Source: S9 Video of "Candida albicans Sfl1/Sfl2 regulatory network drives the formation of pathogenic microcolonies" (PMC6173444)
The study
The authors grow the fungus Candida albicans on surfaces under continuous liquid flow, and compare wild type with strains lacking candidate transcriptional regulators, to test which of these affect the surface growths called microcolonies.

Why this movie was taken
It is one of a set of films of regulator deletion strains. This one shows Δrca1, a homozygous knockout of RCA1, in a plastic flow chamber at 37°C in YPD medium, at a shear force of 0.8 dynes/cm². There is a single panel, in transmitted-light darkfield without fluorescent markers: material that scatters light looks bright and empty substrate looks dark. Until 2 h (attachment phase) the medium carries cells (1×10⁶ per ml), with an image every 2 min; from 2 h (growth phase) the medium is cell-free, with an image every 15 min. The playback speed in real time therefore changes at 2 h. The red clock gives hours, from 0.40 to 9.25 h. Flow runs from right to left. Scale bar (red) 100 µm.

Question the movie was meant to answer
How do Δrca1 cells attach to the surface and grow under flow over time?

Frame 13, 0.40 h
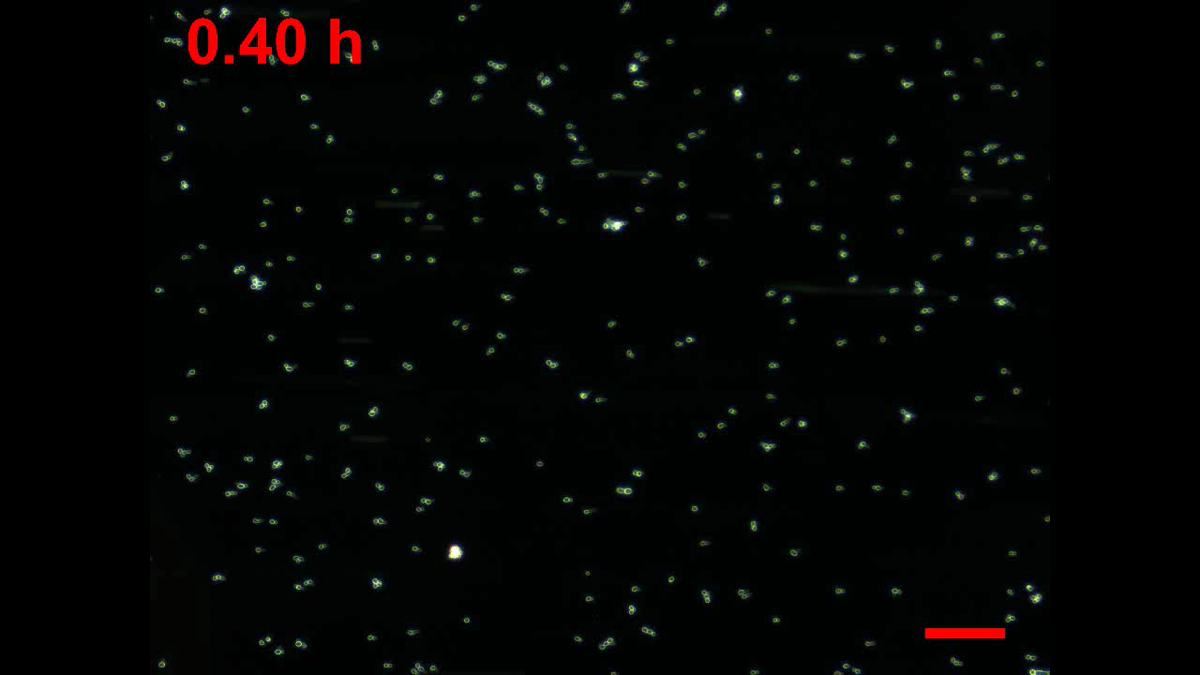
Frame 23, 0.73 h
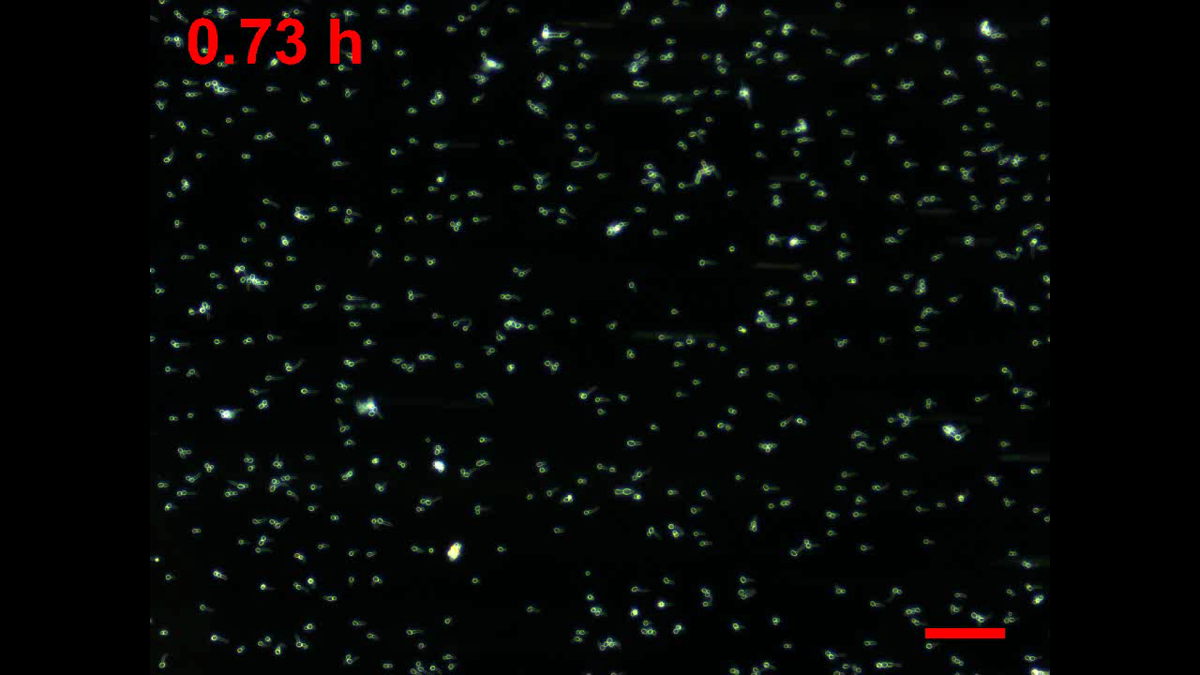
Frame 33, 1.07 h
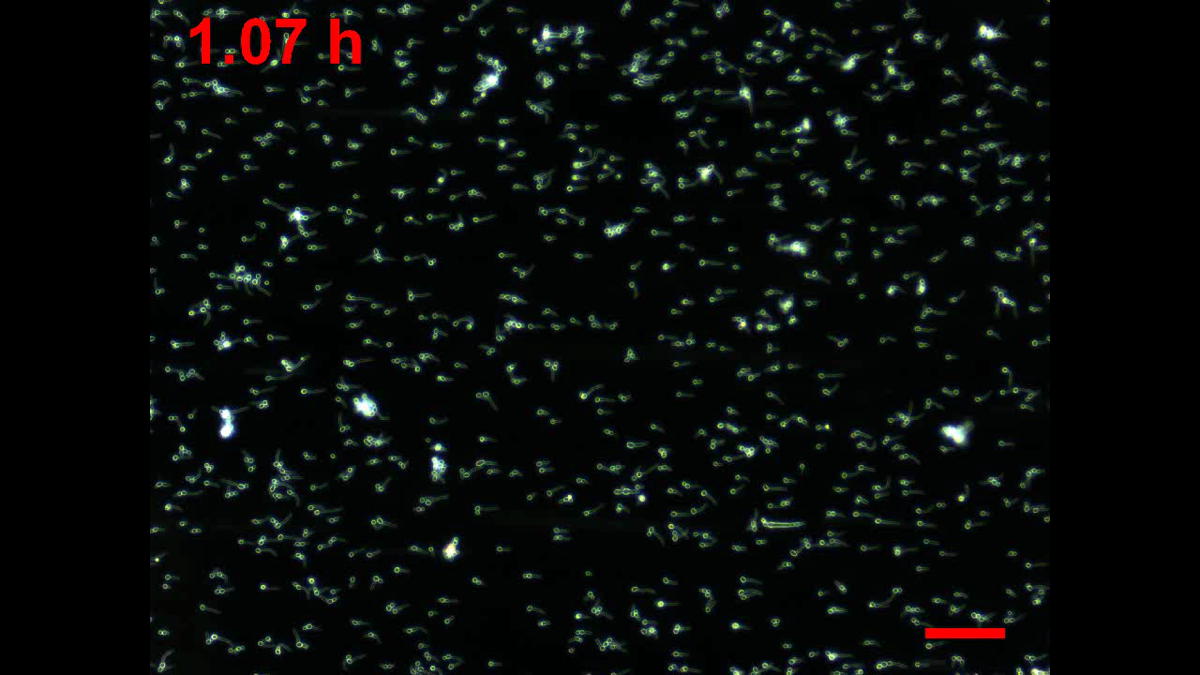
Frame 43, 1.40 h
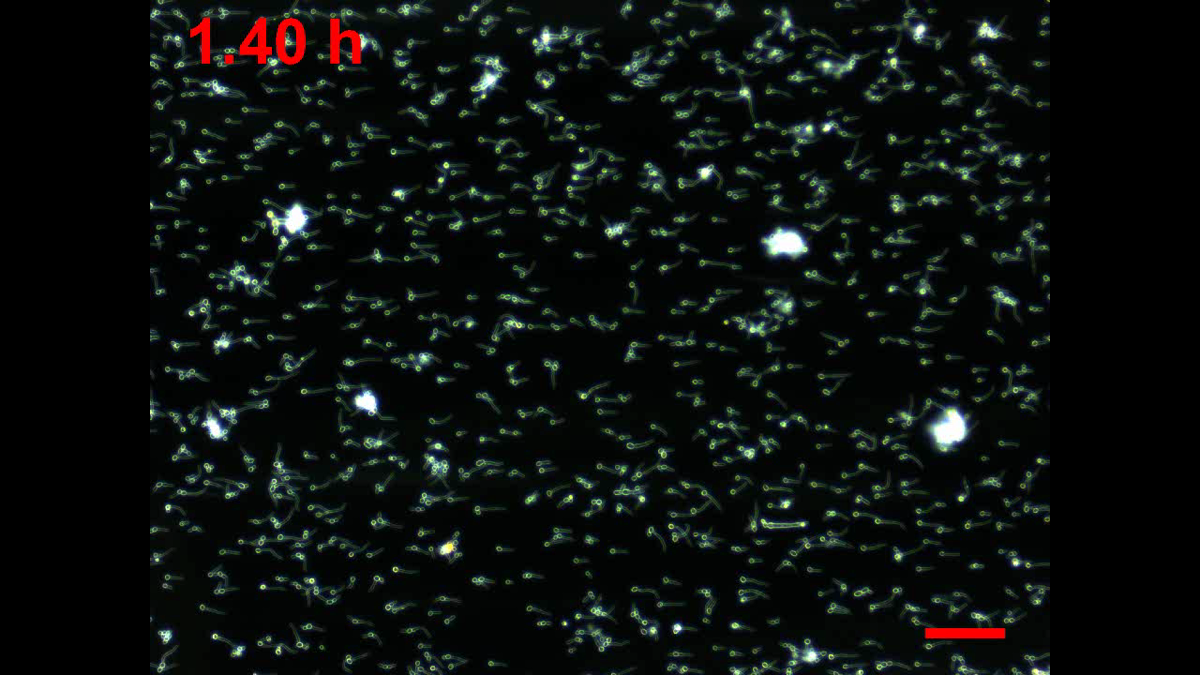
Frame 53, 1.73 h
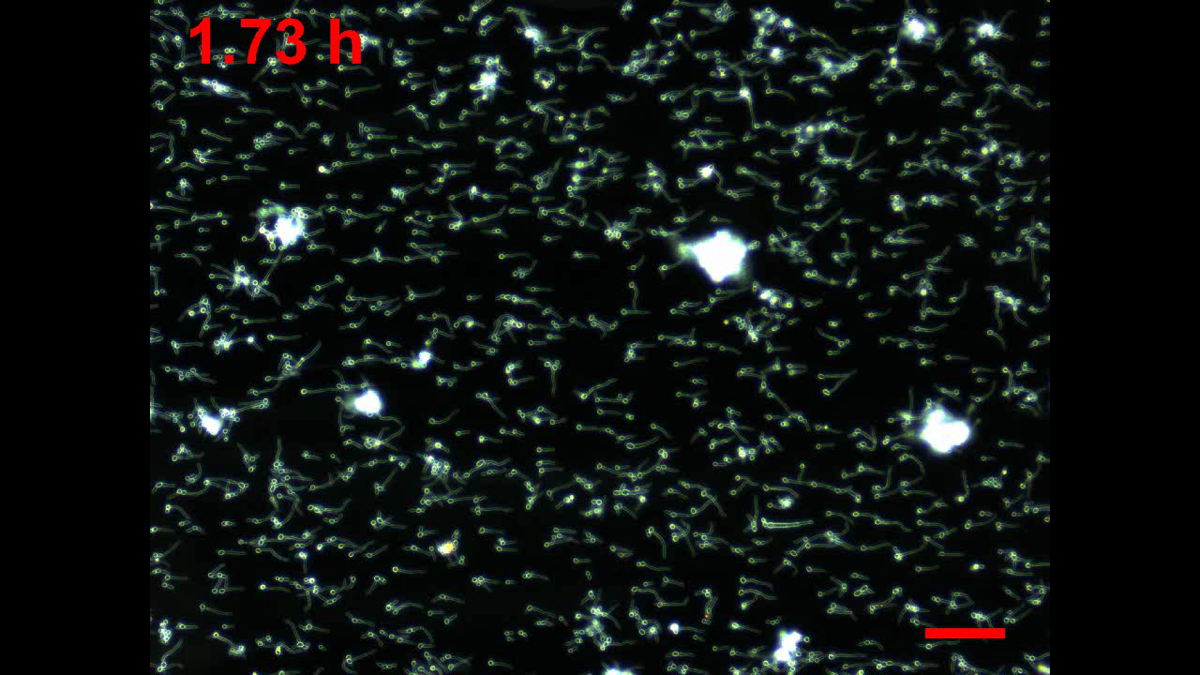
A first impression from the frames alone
Germ tubes point upstream, with the mother cell trailing downstream. Seen: most scorable cells have the round mother cell on the downstream side and the tube extending into the flow, and the bias persists as tubes lengthen. A yeast held by its mother cell should have its free tube swept downstream, so this is the opposite of simple drag on a new tube. Inference: the tube probably becomes the stronger anchor and the mother cell swings behind it like a weathervane. Oriented emergence or growth toward the flow remains possible. The wild-type film shows the same bias, so it is probably not caused by Rca1 loss.

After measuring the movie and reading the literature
Germ tubes point upstream from the start
In four of five films of this fungus settling on plastic under flow, most first filaments (roughly seven to nine in ten of the cells scored) point into the current, and tracked cells in the two of these films that were followed cell by cell already pointed that way when the filament could first be scored, with very little later turning.

The cause is untested: there is no stopped-flow, reversed-flow or adhesin-mutant control in this chamber. What can be seen is the following.

A Candida yeast on plastic at 37 C soon puts out a germ tube. If the yeast body held the cell down, a loose tube should trail downstream. The reverse is seen: at frame 43, 161 of 182 scored tubes pointed upstream and 5 downstream (overlay). At frame 33 wild type shows 55 of 63, mcm1 114 of 144, tye7 135 of 193, so loss of Rca1 is not needed. The efg1 film, scored identically, shows 39 of 84 upstream and 33 downstream at frame 52, which makes an optical artefact unlikely.

The first reader suggested that the mother swings behind an anchored tube like a weathervane. Once a tube is visible this is rare: 6 of 242 tracks turned more than 45 degrees, the mother stayed put and the tip advanced upstream. Tip steering is not supported either, though few tubes started off axis.

The direction is therefore set earlier. In the main film 54 of 56 cells that landed with a tube pointed upstream. Of cells that landed round, 139 of 171 did, although the tube became scorable a median 12 frames (24 min) later. Oval mothers reveal their own rotation: of 72 landing without a scored tube, 67 turned less than 25 degrees, and 57 of those later pointed upstream against 2 downstream.

My preferred inference is that the tube, or the site about to make it, is the sticky pole, and that the body settles downstream during capture. Weaker bias in slow germinators fits. Some measurements go against it: the faint upstream asymmetry at landing nearly vanishes at the next time point, mother displacement was not diagnostic, and wild-type cells landing with tubes were no better aligned than round ones (37 of 47 versus 29 of 32). A flow-biased emergence site in a fixed cell remains a serious rival, and early loss of downstream-pointing cells cannot be excluded.

The source paper does not report this in the passages read; it says later hyphal growth is unrelated to flow direction, which is compatible. The core idea is in print: pre-germinated cells on plasma-coated catheter material adhere in a flow-oriented way attributed to the tube tip, and als3 mutants largely lose it (PMC7595616). What is left as new is that cells landing without a visible tube already behave this way. The observation stands, the anchor idea is plausible, late swinging is not supported, and the novelty is moderate.

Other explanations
1. Flow-biased emergence site in an already fixed cell (about 0.3). For: oval non-turning mothers, 57 of 67 upstream; WT 22 of 24; strict round landers with wait of at least 10 frames, 55 of 66 upstream, 3 downstream; WT round landers as biased as tubed ones. Against: an invisible adhesive pole fixed at landing predicts the same; bias is lower after long waits (small n).
2. Tip steering into the flow (about 0.03). Against: tubes starting 30-60 deg off axis turned further away (mean 23 deg, n=11); tye7 tubes curl off axis. For, but weak: 4 main tracks starting beyond 120 deg turned a mean 42 deg toward upstream, possibly segmentation flips.
3. Weathervane rotation after a visible tube (about 0.05). Against: checks.
4. Selective loss of downstream-pointing cells before they are scored (about 0.08): not excluded; no loss seen after scoring.
5. Optical or scoring artefact (about 0.02). Against: same pipeline gives cosine near 0 in efg1; visible by eye.
6. Rca1-specific effect: not needed, since WT, mcm1 and tye7 show it.

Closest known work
Nearest, opened in passages: PMC7595616 (Virulence 2020). Pre-germinated C. albicans on plasma-coated catheter polyurethane under flow; tube angles show flow-oriented adhesion attributed to the tube tip, almost random in als3-delta. It cites Wilson and Hube's reasoning that a tip-held cell lies with the mother aligned in flow direction. Same: the orientation and the tube-as-anchor reading. Left as new: cells followed from landing without a visible tube, and the near absence of later rotation.
PMC5715965 (J Fungi 2017; opened, passages): same flow system; germinated cells often roll with the long axis across the flow; the role of rolling in attachment was left undetermined.
PMC6707306 (2019; opened, passages): same system, rolling then attachment then maintenance; no orientation in the passages returned.
PMC12884456 (opened, passages): perfused hyphae; no growth-direction result found.
PMC4371639 (search abstract only): contact-induced tip asymmetry, no flow.

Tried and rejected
Downstream shift of the mother as a sign of pivoting: downstream edge moved 0.8 px in upstream-tubed main cells, 0.2 in other main cells, 0.2 in WT, about 1.0 in unbiased efg1; inconsistent, not diagnostic. Two-cell pairs as rotation markers: 0-4 usable per film. Tip-steering in WT and efg1: too few off-axis tracks, apparent turns of about 160 deg are probably flips in segmentation. Opposite-pole second tubes: 17 of 174 late tracks, may include neighbours, not used. Frames up to 13: too few scorable tubes (5 at frame 13, 2 of them upstream). Landing axis lies within 30 deg of flow in all three films tested, including efg1 (58 of 72, 21 of 24, 52 of 55), so the axis alone is not the finding, only the upstream choice of end.

